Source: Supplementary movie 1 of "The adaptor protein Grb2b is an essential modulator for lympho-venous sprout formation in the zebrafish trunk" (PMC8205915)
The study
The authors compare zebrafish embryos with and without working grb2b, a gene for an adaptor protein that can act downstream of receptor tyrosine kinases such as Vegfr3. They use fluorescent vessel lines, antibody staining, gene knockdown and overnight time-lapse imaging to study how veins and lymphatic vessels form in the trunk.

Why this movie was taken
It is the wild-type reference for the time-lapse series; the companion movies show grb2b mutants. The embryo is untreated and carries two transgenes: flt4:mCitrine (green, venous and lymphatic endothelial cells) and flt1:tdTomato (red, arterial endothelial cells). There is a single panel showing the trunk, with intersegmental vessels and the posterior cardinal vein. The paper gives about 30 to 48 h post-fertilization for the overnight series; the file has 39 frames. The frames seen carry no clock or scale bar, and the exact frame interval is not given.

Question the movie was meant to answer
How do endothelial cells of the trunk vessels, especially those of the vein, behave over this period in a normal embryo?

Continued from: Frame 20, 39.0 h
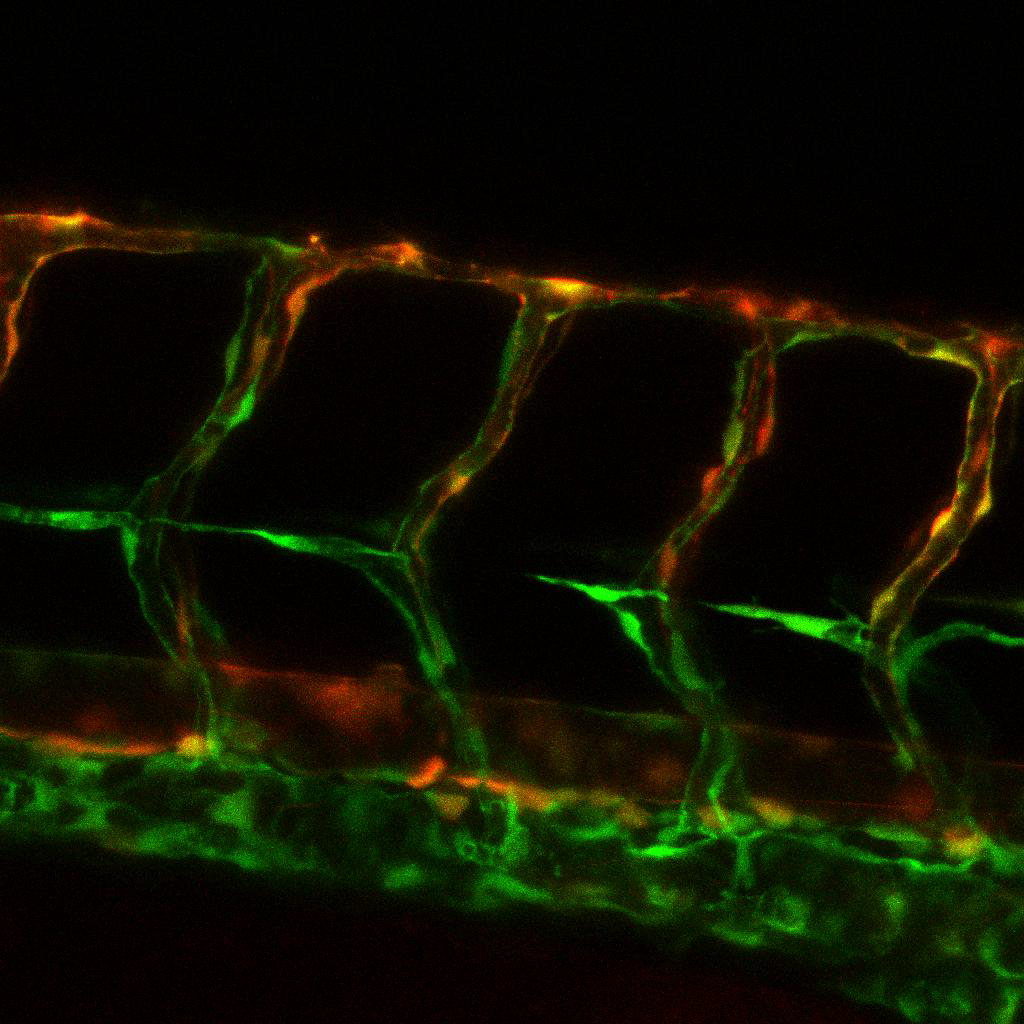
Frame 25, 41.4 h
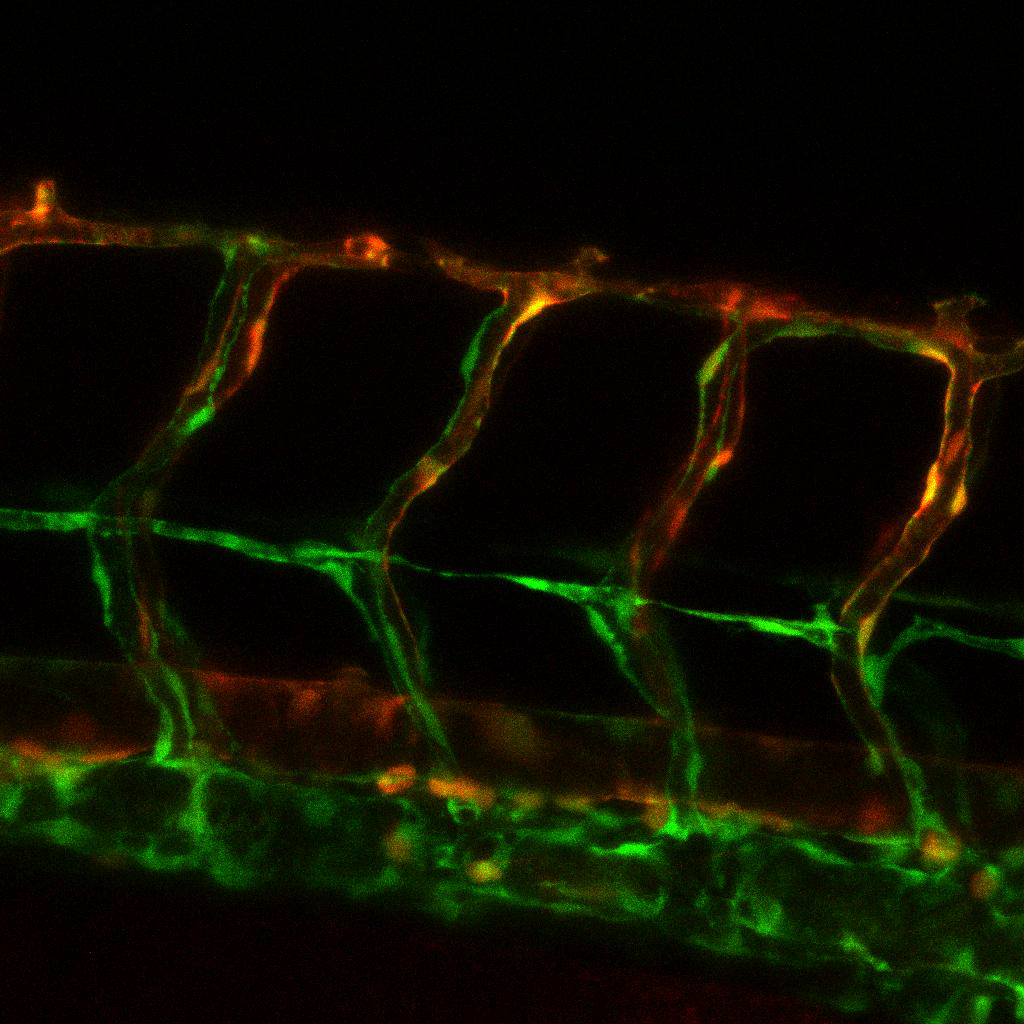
The emigrating venous cells have completed a chain along the horizontal myoseptum, partly by dividing on the way. The fifth vessel's leading cell pulled in its processes and at 39.5 h was two smooth, rounded bodies meeting at a sharp furrow, a division; it had spread and re-extended by 39.9 h and now touches the fourth vessel. The third vessel's emigrant similarly rounded at 40.4 h and was two separate bodies by 40.9 h, so it probably divided as well. The fourth vessel's tip waited short of the third vessel's bend for about two hours, then joined within the last half hour by a very thin bridge.

Inside the fourth vessel, a cell carrying both reporters climbed most of the upper segment between 39.5 and 40.9 h. In other embryos, cells of future intersegmental veins move dorsally while those of future arteries hardly do (PMC6737902), so this supports venous conversion here. The second vessel's venous root has opened into two bright flt4-positive walls reaching the vein, suggesting a lumen. The third vessel's venous link has tapered again and a thin flt1-positive strand runs along its flank, so its root is unsettled.

Endothelial cells of the dorsal longitudinal vessel are sending up new protrusions, so it is not simply quiescent. Its thin segment between vessels two and three appears broken, through pruning or by leaving the imaged depth.

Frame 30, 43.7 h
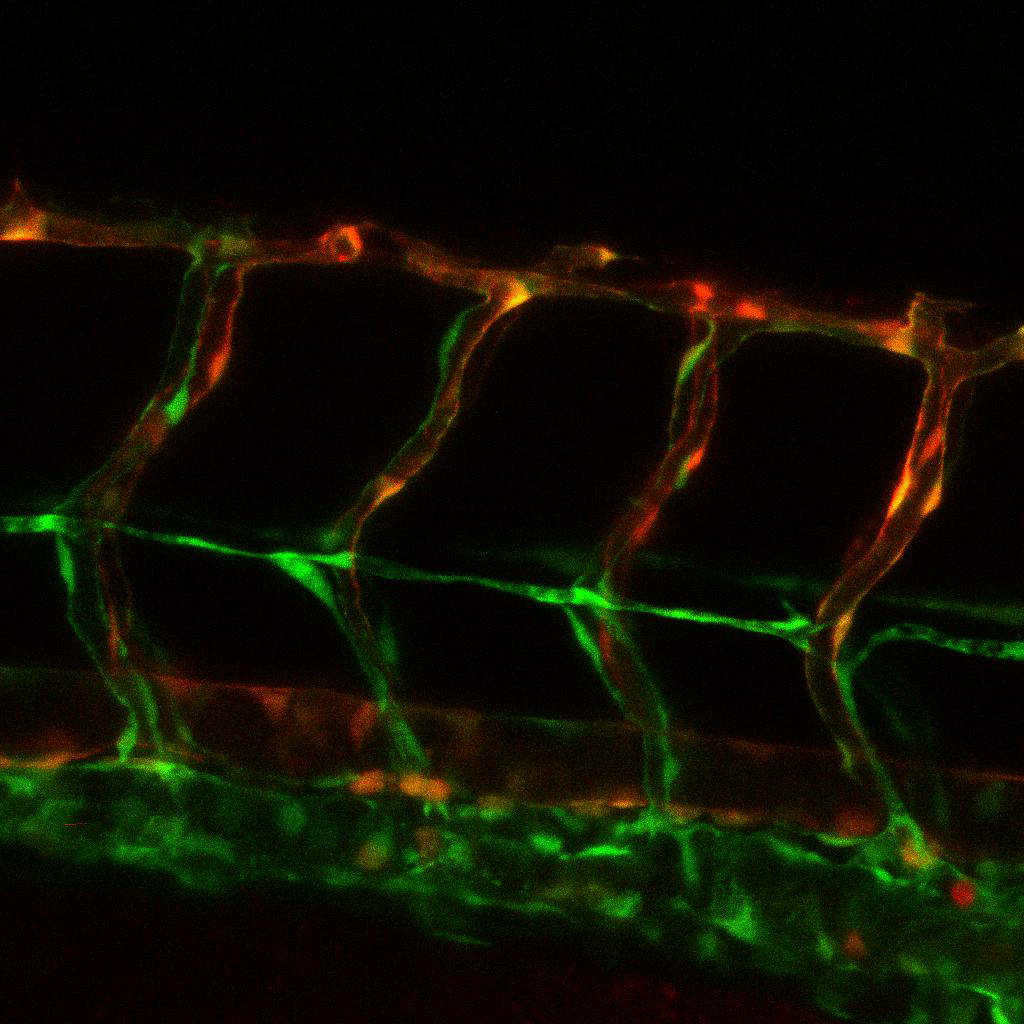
The myoseptal chain is now being consolidated: its cells have stopped mainly searching and are redistributing along connections already made. The hair-thin bridge between the third and fourth vessels thickened within about an hour and has held, probably as cytoplasm flowed in behind contacting tips. Between the fourth and fifth vessels, the two daughters of the earlier division drew apart, one near the fifth vessel's bend and the other farther along, then both flattened. Division has thus turned one emigrant into two links of the chain.

On the far side of the fifth vessel, the flt4-positive body at the wall thinned as the outgoing strand thickened, fitting emigration onto the strand. The strand's dark pockets could be early hollowing or vesicles.

The dorsal longitudinal vessel's apparent break is now spanned by a thin wall, first faintly seen at 41.8 h and lying a little more dorsally than the lost segment, so the gap was probably rebridged rather than pruned. Beside it, cells have arranged into a hollow ring by about 42 h, which may be a new lumen. Its cells still probe dorsally. The third vessel's venous root remains unsettled: its flt4-rich foot broadened, without proof of an open connection.

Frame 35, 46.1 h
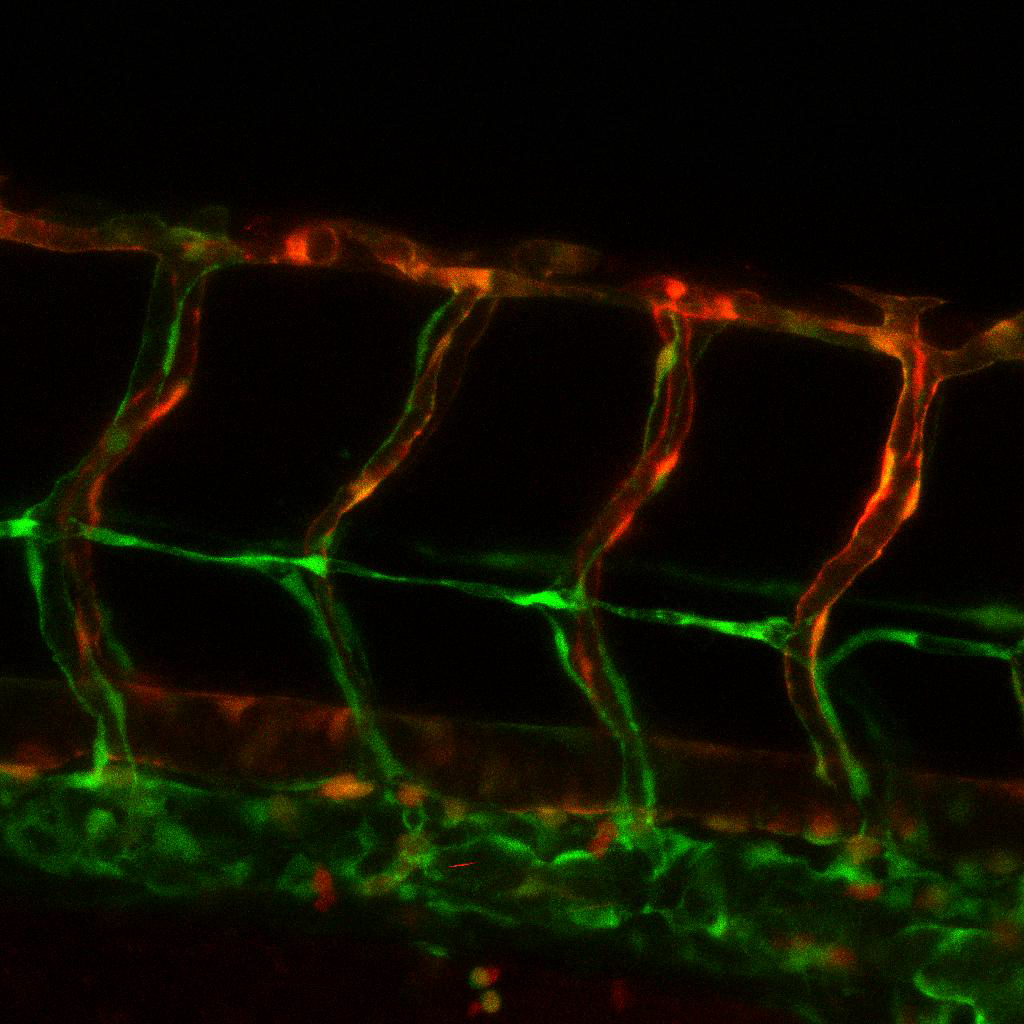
The myoseptal chain stays connected while the vessels crossing it sort out their roots. On the fifth vessel, the flt4-rich strand that ran to the vein is drawing upward: its bright lower end lay at the aortic floor at 45.2 h and only halfway up the aorta by 46.1 h, leaving a dim tail. The flt1-rich tube beside it still tapers to a point at the aortic roof. Losing the venous link and keeping the aortic root is how intersegmental arteries persist in other work (PMC6737902). The second, third and fourth vessels keep strands to the vein, and the fourth's paired walls strengthen the case for a venous root.

On the second vessel's upper part, a flt4-rich cell parted at about 44.7 h into two bodies, probably by division; one then moved dorsally and the other stayed.

Beside the third vessel, the broad flt4-positive body tapers as the chain just toward the second vessel thickens, fitting further emigration. Dark pockets recur in the strand beyond the fifth vessel, possibly early hollowing, but vesicles or gaps between overlapping cells could look the same.

Dorsal longitudinal cells still remodel: the hollow ring between vessels two and three enlarges, and a cell above the fifth spreads two lateral arms. Along the aortic floor and in the vein, rounded flt1-positive bodies change position; some may be blood-forming cells leaving the aorta, though their identity is unmarked.

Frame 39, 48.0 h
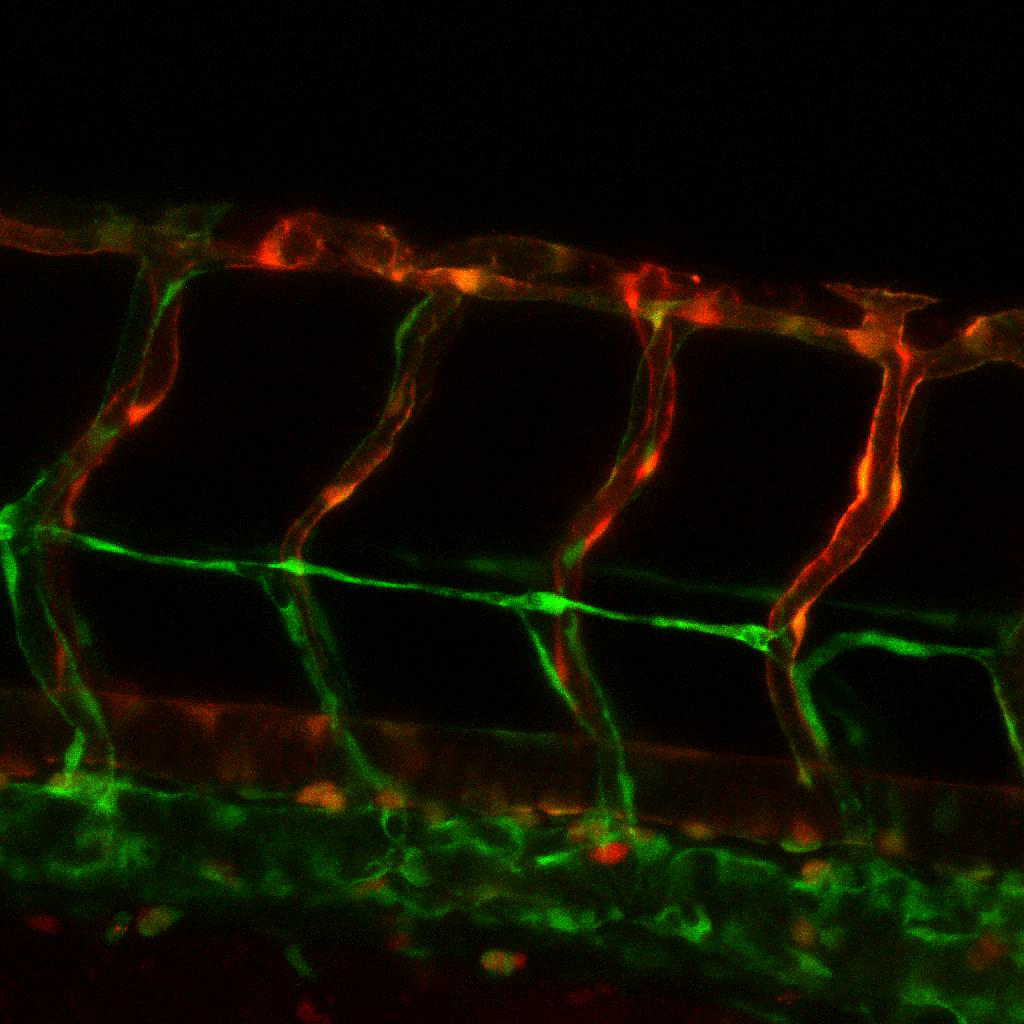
The myoseptal chain is settling into a continuous strand while other flt4-positive cells move up inside a vessel that is probably becoming a vein. On the fourth vessel, an flt4-rich strand just above the myoseptum thickens at about 47 h and condenses into a compact cell body within the wall by 48 h. Higher up, the cell carrying both reporters, which had rested in the upper segment since about 41 h, moves again and reaches the dorsal longitudinal junction by about 47.5 h. In other zebrafish work, most intersegmental cells polarise against flow and cells of future veins move dorsally (PMC6737902), so this fits a vessel draining to the vein; flow is not visible here.

At the third and fourth vessels, chain cell bodies now straddle the wall, and the third vessel's broad connection to its lower flank has thinned, suggesting lymphatic precursors are loosening from the vessels that guided them.

The fifth vessel is probably staying an artery. The bright end of its flt4-rich strand has risen to the aortic roof, only a dim trace still crosses the aorta to the vein, and the wide, flt1-rich tube keeps its pointed contact with the roof. Its sprout may therefore be letting go of the vein after feeding the chain. Beyond this vessel, the paired edges have filled with flt4 signal, so my suggestion of early hollowing there looks weak.

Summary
The trunk builds its vessels in two waves. An arterial network is already in place at 30 h, and venous cells then remodel it and add a probable lymphatic route, driven by Vegfc–Flt4 signalling in other work. From 30 to 32 h, flt4-positive cells climbed from the posterior cardinal vein over the aorta and attached to intersegmental vessels. From 33 h, flt4-positive cells halfway up those vessels extended processes along the horizontal myoseptum. Several cells divided, on the vessels (about 34.3 h, probably also 30.9 and 44.7 h) and in the chain itself (39.5 h, probably also 40.9 h). The second and fourth vessels exchanged an aortic root for a venous one between about 34 and 36.5 h, and both new roots looked hollow by about 40 h. Emigrants bridged the remaining gaps by 41.4 h, and by 48 h the chain was a continuous flt4-positive strand crossing vessels whose upper parts still contain flt1-positive cells. The fifth vessel kept its contact with the aorta, while its strand to the vein drew upward after 45 h. Dorsal longitudinal cells kept remodelling. Times are estimated from frame number.

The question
The movie answers this largely. Venous cells sprout dorsally, use the intersegmental vessels as substrates, probe and retract, divide, and migrate along the myoseptum into a connected chain (32.4, 36.6, 41.4 and 48.0 h). The vessels then part ways. The second and fourth lose the aorta and gain the vein, the fifth probably stays arterial, and the third keeps a strand to the vein but its fate is unclear. This fits earlier work in which most sprouts make three-way links that resolve to artery or vein (PMC6737902). The movie does not prove lymphatic fate, venous flow or open junctions. Some emigrants may descend from primary-sprout cells that already expressed flt4. In the companion mutant movies, however, such double-labelled cells are present and no myoseptal chain forms, which favours a venous origin unless loss of Grb2b also blocks their exit. One wild-type embryo cannot by itself show what Grb2b does.

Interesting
1. The fourth vessel gained a venous root while also supplying myoseptal cells, although other work reports these cells mostly where a vessel stays arterial (PMC6737902). One sprout may yield both fates, perhaps by division, or two cells may share a route. I am fairly sure of the coincidence, unsure of lineage. Photoconverting single venous cells, with Prox1 staining, would test it.

2. Dorsal longitudinal cells formed upward protrusions at 41.4 h, and a hollow ring that appeared by about 42 h grew through 48.0 h. These could be new sprouts, or cross-links to the opposite vessel. The remodelling is clear; its meaning is a guess. Three-dimensional imaging with a perfused dye, with and without Vegf receptor inhibition, would distinguish these.

3. One double-labelled cell bent out of the aortic floor from about 32.4 h and rounded up beneath it by 34.3 h; similar rounded bodies then collected along the floor and in the vein. They may be blood-forming cells, since the floor is largely blood-forming endothelium around this age (PMC11136496). Faster-moving labelled bodies below the vein from about 44 h could be their progeny, or macrophages holding debris. My confidence is moderate for the first group, low for the second. Imaging with runx1 or cd41 and macrophage reporters, plus runx1 loss, would test this.

